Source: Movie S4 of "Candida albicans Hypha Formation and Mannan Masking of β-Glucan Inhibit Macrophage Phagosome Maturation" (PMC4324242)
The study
The authors use live-cell imaging of mouse macrophages mixed with the fungal pathogen Candida albicans to test how fungal viability, shape (yeast or hypha) and cell wall composition affect the phagosome after uptake.

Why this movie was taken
It shows J774.1 mouse macrophage-line cells with live cells of the C. albicans Δmnt1/2 mutant (NGY337), which adds only a single mannose to its O-mannosylated proteins. It is paired with a movie of the control strain CAI4 (Movie S3). Green is FITC, applied to the fungal cells before mixing. Red is LysoTracker Red (LTR), a dye retained in acidic compartments. Grey is the transmitted-light image. Single panel; images taken at 1-min intervals for about 5 h at 37°C; the clock at top right reads h:min:s. The scale bar at bottom left has a very small label, apparently 2.3 µm (reading unsure).

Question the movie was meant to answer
What happens to the mutant fungal cells and the macrophages over 5 h, and where, when and how strongly does LTR signal appear in relation to the fungus?

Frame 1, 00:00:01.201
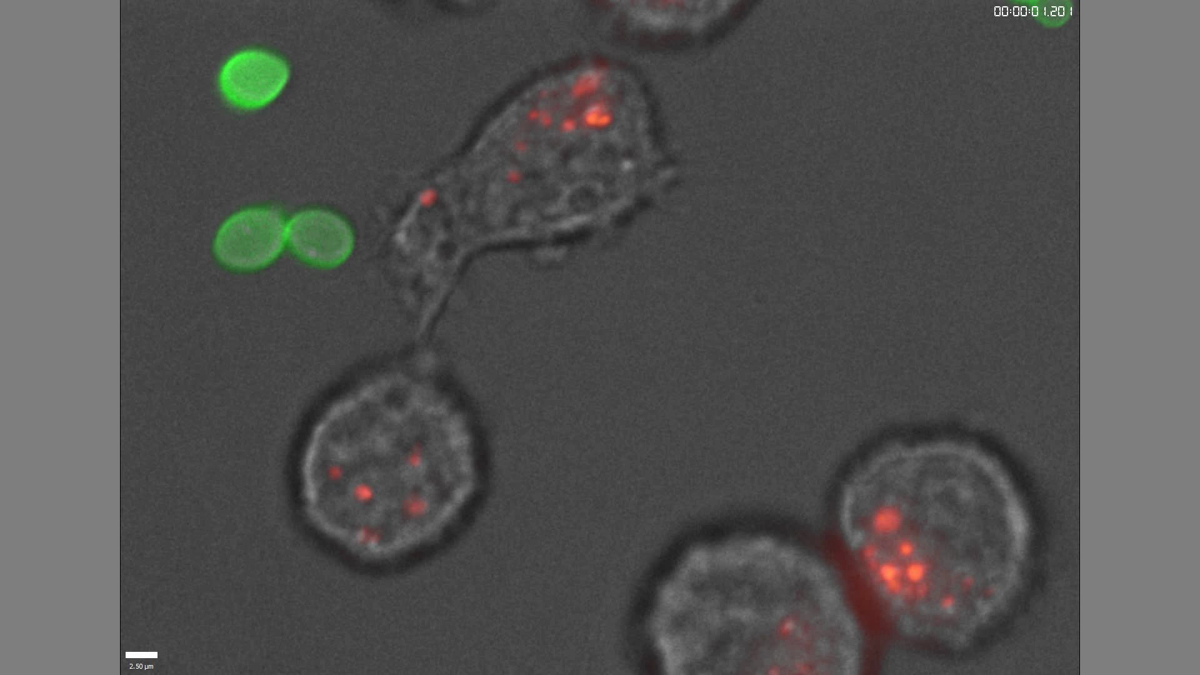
The system is a phagocyte meeting a live fungus whose outer wall has been altered. J774.1 macrophages normally bind wall mannans and glucans through surface receptors, push actin-driven membrane around the yeast and seal it in a phagosome. In maturing phagosomes generally, proton pumps then acidify the compartment as it fuses with late endosomes and lysosomes. *C. albicans* can oppose this by surviving, switching to hyphae and altering phagosome pH. The Δmnt1/2 mutant carries truncated O-mannans, so the film tests whether that wall change alters phagosome acidification and the outcome for both cells.

At the start no yeast in view has been engulfed. A single yeast and a joined pair, probably mother and daughter, lie outside the macrophages, with FITC strongest along their walls. Because the dye was applied beforehand, wall made later should be unlabelled. LTR marks scattered puncta inside the macrophages, their resting acidic endosomes and lysosomes, and none surrounds a yeast, which sets the baseline. One macrophage is elongated, with a thin, ruffled extension ending close to the pair and most of its acidic vesicles at the far end; it may be probing or migrating toward them, but one frame cannot show direction. Its neighbours are rounded.

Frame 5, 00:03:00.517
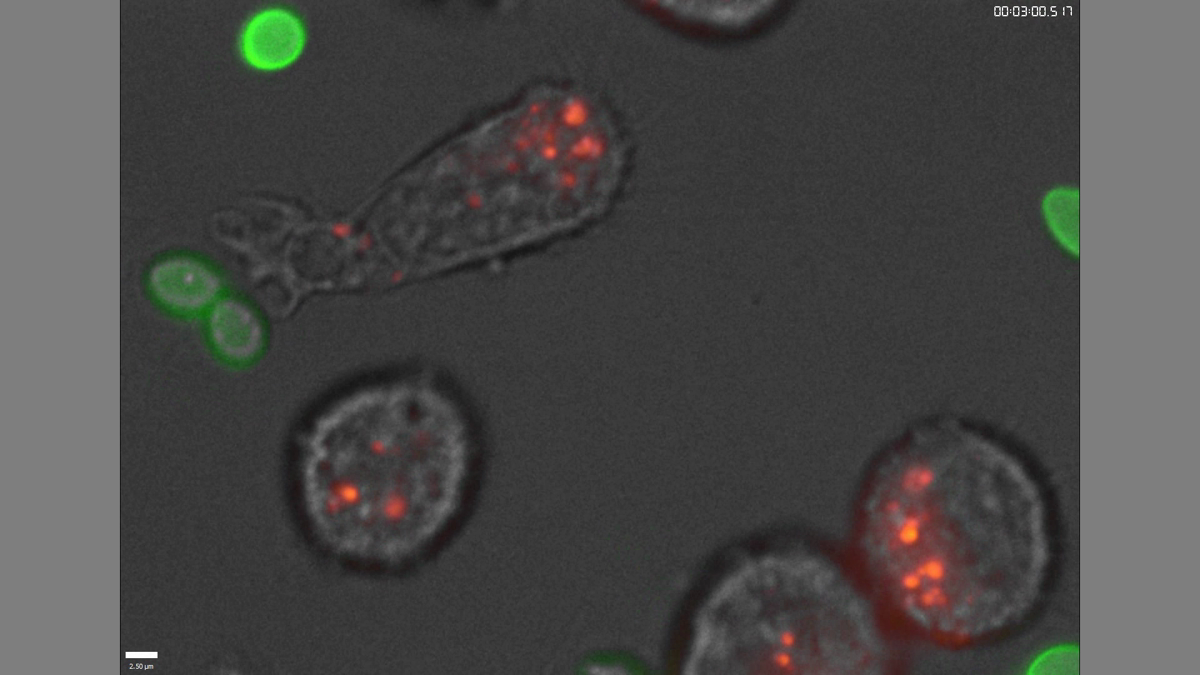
The elongated macrophage is now clearly migrating toward the yeast pair, which settles the direction left open earlier. It lets go of the thin strand that reached its rounded neighbour within the first minute, then pushes its front out by roughly 10 µm or more (taking the scale bar as 2.5 µm), while its rear advances less, so the cell stretches. The front spreads into ruffles and forked lobes that end beside the pair, probably driven by branched actin. Soluble fungal cues may be guiding it, though chance migration is possible.

Uptake has not begun: the pair turns and shifts between frames, so it is not yet firmly held, and no membrane encloses it. Most LTR-positive vesicles stay at the macrophage's rear, with a few at the base of the front, so acidic compartments have not gathered at the yeast. A round, LTR-negative vacuole behind the ruffles may be a macropinosome. The rounded macrophages stay in place.

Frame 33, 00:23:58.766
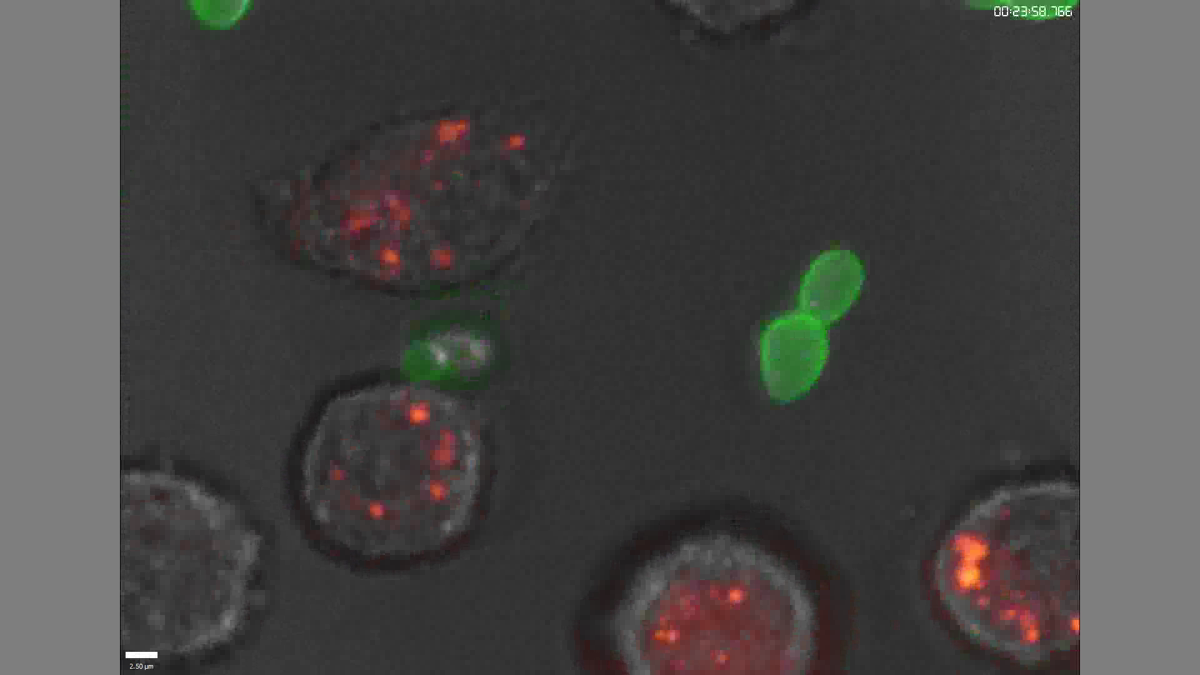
The macrophages probe and reposition but capture no yeast in view. The first joined pair slides past the elongated macrophage's front and along its rounded neighbour, swings back against the ruffles at about 9-11 min, yet drifts out of view by about 18 min, so contact alone did not secure uptake and targeted chemotaxis is less certain. A different joined pair entered at about 6-7 min and now floats free between the cells. The elongated macrophage's front keeps ruffling for some minutes, then withdraws as the rear moves forward about 6 µm, leaving a shorter, broader cell. Its LTR-positive vesicles, once packed at the rear, spread through the body and into the front, probably carried along microtubules. No yeast lies inside that cell, so this is not recruitment to a phagosome.

A lower rounded macrophage also pushes out a ruffled protrusion near a passing budding yeast, then retracts it by about 13 min; "stay in place" did not mean inactive. That yeast now touches the first rounded macrophage. Its small bud often looked dimmer in FITC than the mother while it was in focus, as new wall would, which points to a live fungus; its present blur hides its shape. No LTR surrounds it and engulfment is not evident.

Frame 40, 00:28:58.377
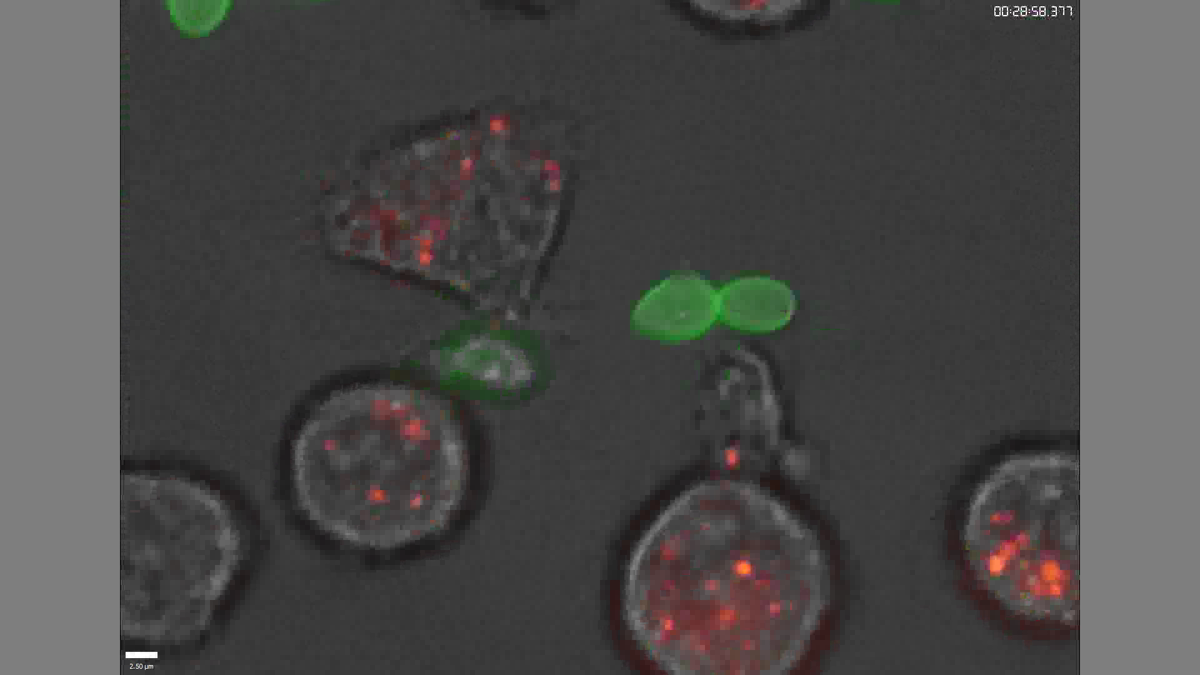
Two macrophages now reach toward separate yeasts, but neither has engulfed one. The lower rounded macrophage shifts toward the drifting pair, raises short ruffles by about 27 min, then within roughly two minutes sends out a narrow protrusion about 9 µm long that ends just short of the pair. Such speed fits actin polymerization pushing the membrane. Its aim suggests sensing of fungal cues, though the pair also drifted across its path. The pair keeps turning and moving, so firm capture is unlikely. One LTR-positive vesicle sits at the protrusion's base, the rest in the cell body; an acidic organelle has moved forward, but no phagosome exists there to acidify.

The elongated macrophage draws in its rear, spreads into a wedge and extends a corner to the budding yeast beside its rounded neighbour. That yeast now lies between the two cells, probably touching both, but its blurred focus hides any phagocytic cup. No LTR ring surrounds it.

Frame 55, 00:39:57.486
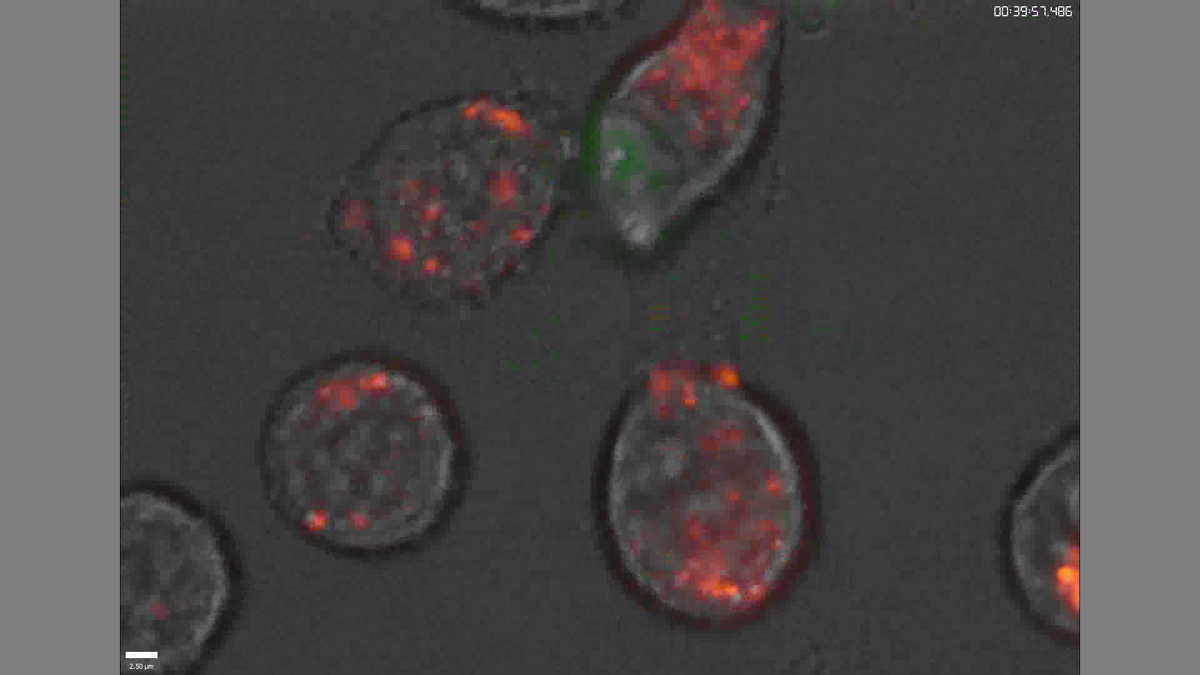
The first captures are now under way, and two macrophages take part. The wedge-shaped cell draws the budding yeast away from its rounded neighbour, and by about 34 min that yeast lies within its outline as a FITC-labelled oval, probably internalized, though one focal plane cannot prove closure. Between 35 and 36 min its FITC almost vanishes while its oval outline stays visible. The free pair beside the cell keeps its full FITC at that moment, so bleaching cannot explain the loss; rapid acid quenching inside a sealed phagosome would, and a small focal shift could contribute. LTR-positive vesicles gather beside it without forming a ring, so lysosome fusion is unproven.

A macrophage arriving from above touches the drifting pair by 36 min, then extends roughly 10 µm in three minutes. The pair's FITC dims within two minutes as it is drawn in, leaving a weak, blurred signal inside the cell's leading end; here the pair also goes out of focus, so quenching is less clear. Uptake is in progress or just completed. Its LTR-positive organelles remain packed at the rear, so acidic compartments have not visibly gathered there. The lower macrophage, having missed the pair, retracts its protrusion, leaving acidic vesicles at its base.

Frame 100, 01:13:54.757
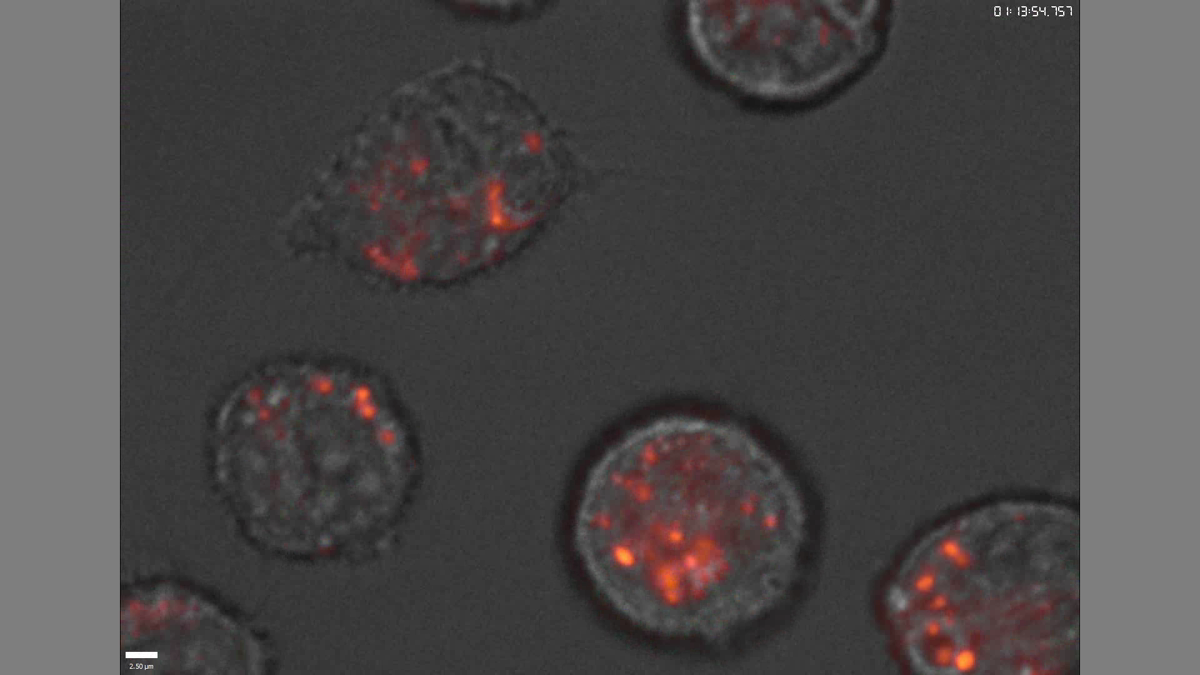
Phagocytosis continues, and lysosomes settle against the first yeast's phagosome. In the formerly wedge-shaped macrophage, LTR-positive organelles form a line along the inner side of the yeast's compartment by about 0:42; they stay there as puncta and short bars, and now as a partial crescent following one edge. This fits lysosomes docking or beginning to fuse, but vesicles pressed against the compartment would look similar, and its interior is not filled with LTR. The yeast's oval outline is clear from about 0:48.

The second macrophage pulls back with the joined pair, and a rounded compartment is visible inside it at 0:42. It then stretches the opposite way and takes in more yeast: two bright FITC-labelled cells, probably another budding pair, reach its far end at 0:47-0:49, one dims sharply by 0:50 with its outline still in view, and FITC is gone by 0:51. The label was fully bright just before uptake, so this repeated, minute-scale loss is better explained by acid quenching than bleaching, though focus cannot be excluded. No hypha is visible piercing either cell.

The lower macrophage finishes retracting and rounds up, its acidic vesicles returning to the cell body. Brighter LTR vesicles there, with no yeast visible, show that LTR intensity alone does not report phagosome acidification.

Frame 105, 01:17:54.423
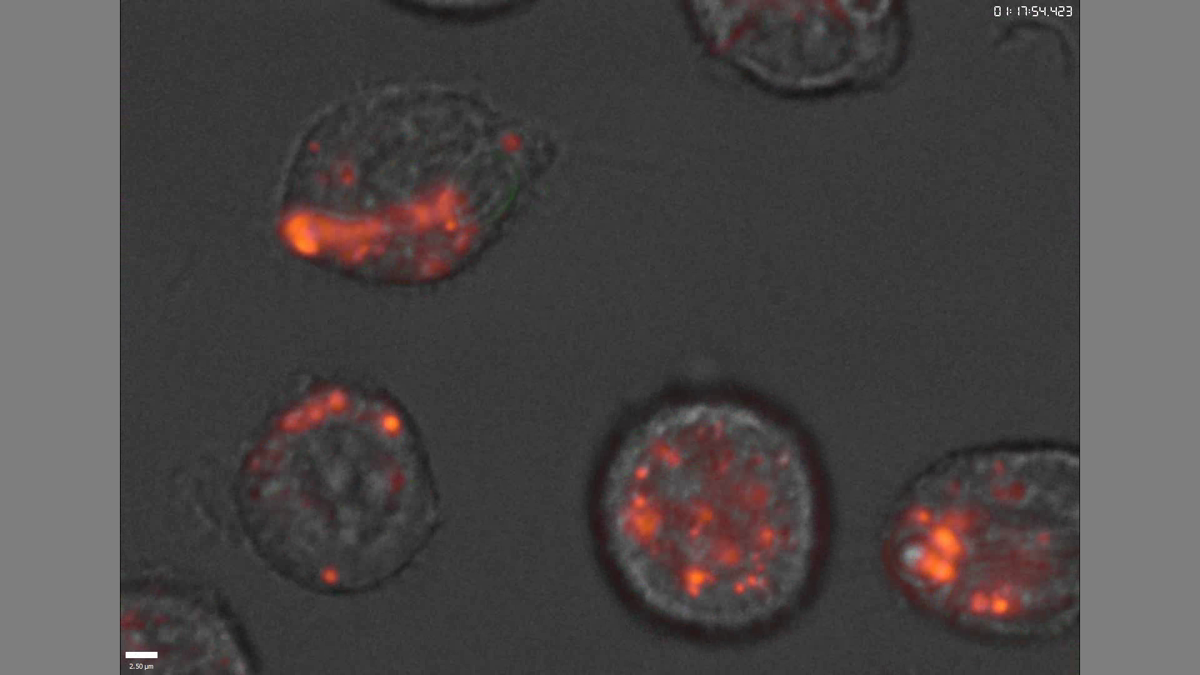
The upper macrophage does hold a yeast, and its acidic compartments are regrouping without enclosing it. A FITC-labelled oval wall reappears by about 1:16 exactly where the internal outline lay, so that outline was the yeast in its phagosome. The label had therefore not been permanently bleached. It fades again over two minutes, most simply through focal shift, though reversible acid quenching remains possible. The yeast shows no hypha.

Meanwhile LTR-positive organelles, scattered until about 1:15, form a bright band from the phagosome's inner side to the cell's opposite end, brightest at that far tip. Rapid clustering, probably along microtubules, could produce this, but because FITC returned in the same minute, a focal change may have revealed a band that already existed. The earlier crescent broke into puncta, weakening the case for fusion; the yeast's surroundings still lack a full LTR ring.

The lower-right macrophage briefly shows a rounded, sharply rimmed body about 4 µm wide at its edge. Its size and bright rim would suit an ingested yeast, but without FITC a macropinosome or bleb is equally possible. Acidic vesicles cluster against it as its outline blurs.

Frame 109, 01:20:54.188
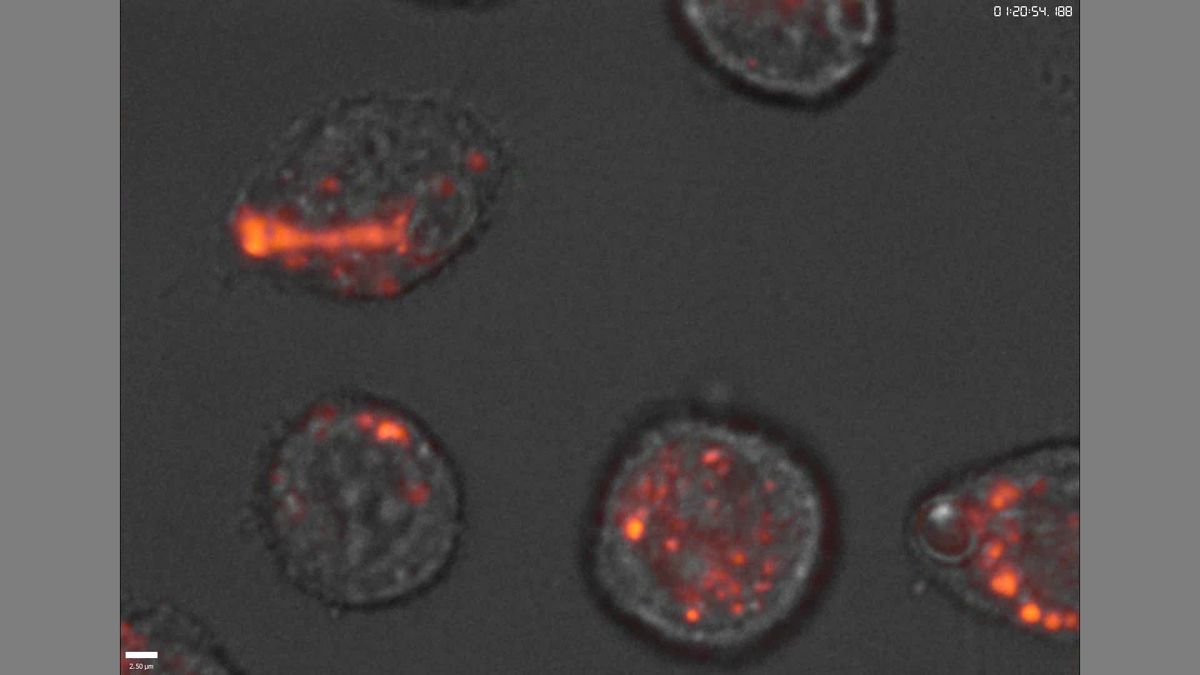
The upper macrophage's acidic compartments draw into a single line running to its yeast. The loose LTR band narrows into a nearly straight rod about 13 µm long, reaching from the phagosome's inner side to the opposite, tapered cell tip. Because it persists for three minutes while the phagosome outline comes and goes, focus alone now explains it poorly. Lysosomes could be aligned on a microtubule bundle. A germ tube in an acidic phagosomal extension is also possible, since wall made after labelling would lack FITC, but no hyphal wall is visible along the rod. The yeast's own compartment remains LTR-poor. The cell shifts about 4 µm toward the bright tip, carrying its cargo.

The lower-right macrophage tapers around the rounded, sharply rimmed body at its tip. Its return inside the cell outline makes a bleb less likely and leaves a vacuole or a yeast phagosome; its earlier disappearance was probably defocus. Acidic vesicles packed beside it spread back through the cell, leaving only faint LTR within, so stable fusion is not evident.

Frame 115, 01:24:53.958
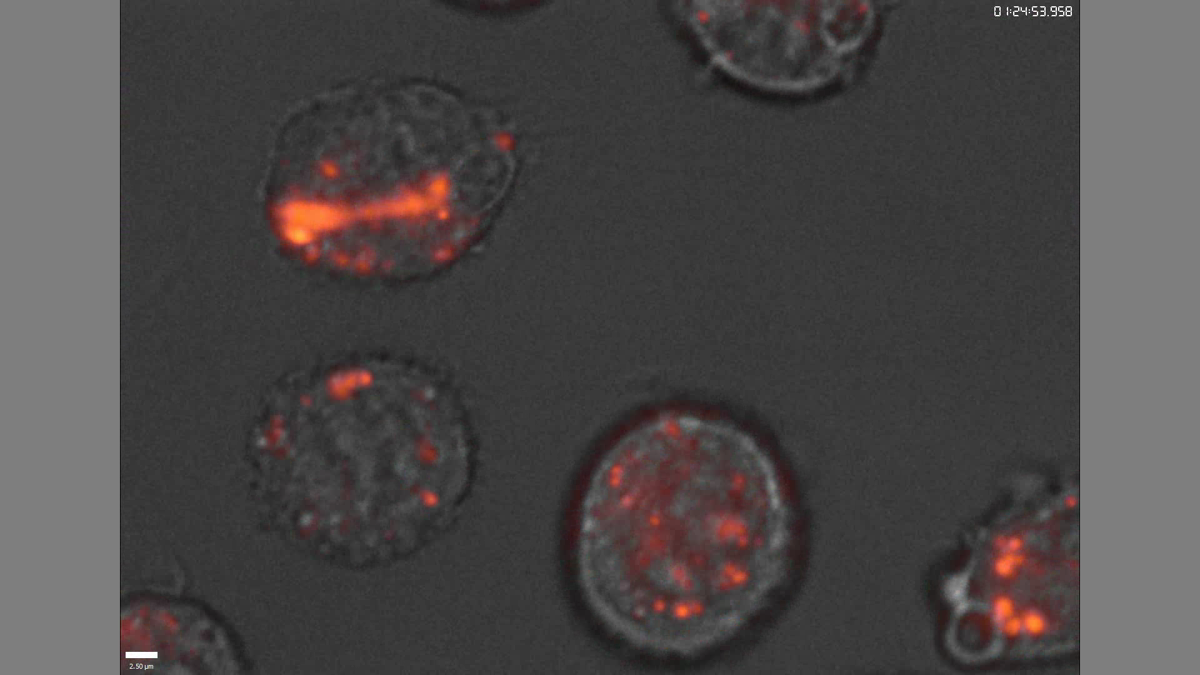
The upper macrophage rounds up around its captured yeast while the acidic line survives as one unit. Its tapered end draws in over about four minutes, and the LTR rod moves back roughly 3 µm and tilts slightly, yet stays about 13 µm long and points at the phagosome. Such coherence suggests a stiff axis rather than loosely crowded lysosomes: either a microtubule bundle or an unlabelled germ tube in an acidic extension of the phagosome. No hyphal wall or clear lengthening separates these. LTR spreads slightly where the rod meets the phagosome, but the yeast's rounded compartment remains LTR-poor.

The lower-right macrophage withdraws its taper, and its rounded, sharply rimmed body slides along the margin until it bulges beyond the cell outline, still round and rigid-looking, with a bright knob beside it. A yeast with a bud pressed against the membrane would look like this, as might a vacuole or bleb; with no FITC, it stays unidentified. Acidic vesicles regroup behind it without filling it.

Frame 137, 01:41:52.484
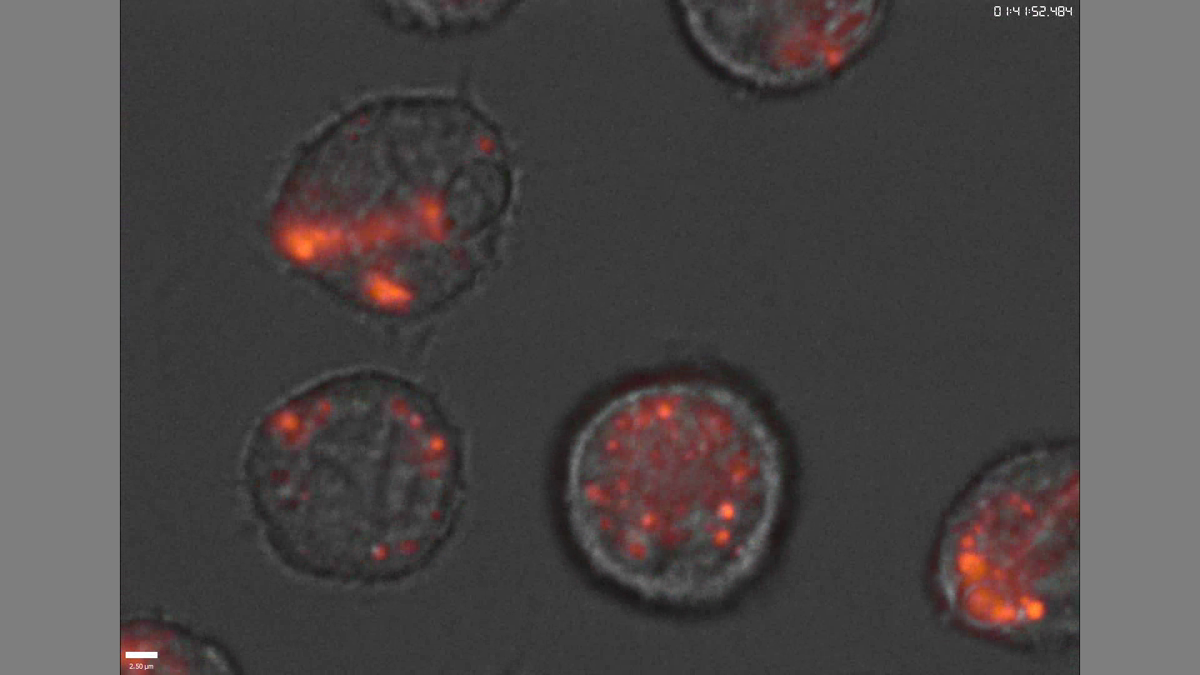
The upper macrophage keeps its yeast, and the acidic rod holds its length for 17 minutes, about 13 µm. *C. albicans* hyphae in culture often extend by some 0.2-0.3 µm per minute, so a freely growing germ tube should have lengthened visibly. An arrested or confined germ tube remains possible, as do lysosomes held along a microtubule bundle. The rod stays coherent until about 1:39, then turns broad and diffuse while the phagosome outline sharpens. A focal shift probably contributes, though lysosomes may also be dispersing. A bright LTR cluster appears near the lower margin, where puncta had been scattered. The yeast's compartment still lacks an LTR ring.

The lower-right macrophage draws its bulge back within its outline by about 1:28, extends a tapered front until about 1:36, then rounds up. LTR-positive organelles now crowd around, and perhaps fill, a rounded compartment at its edge, suggesting an acidic vacuole. I cannot trace it continuously to the earlier bulge, and no FITC marks a yeast there.

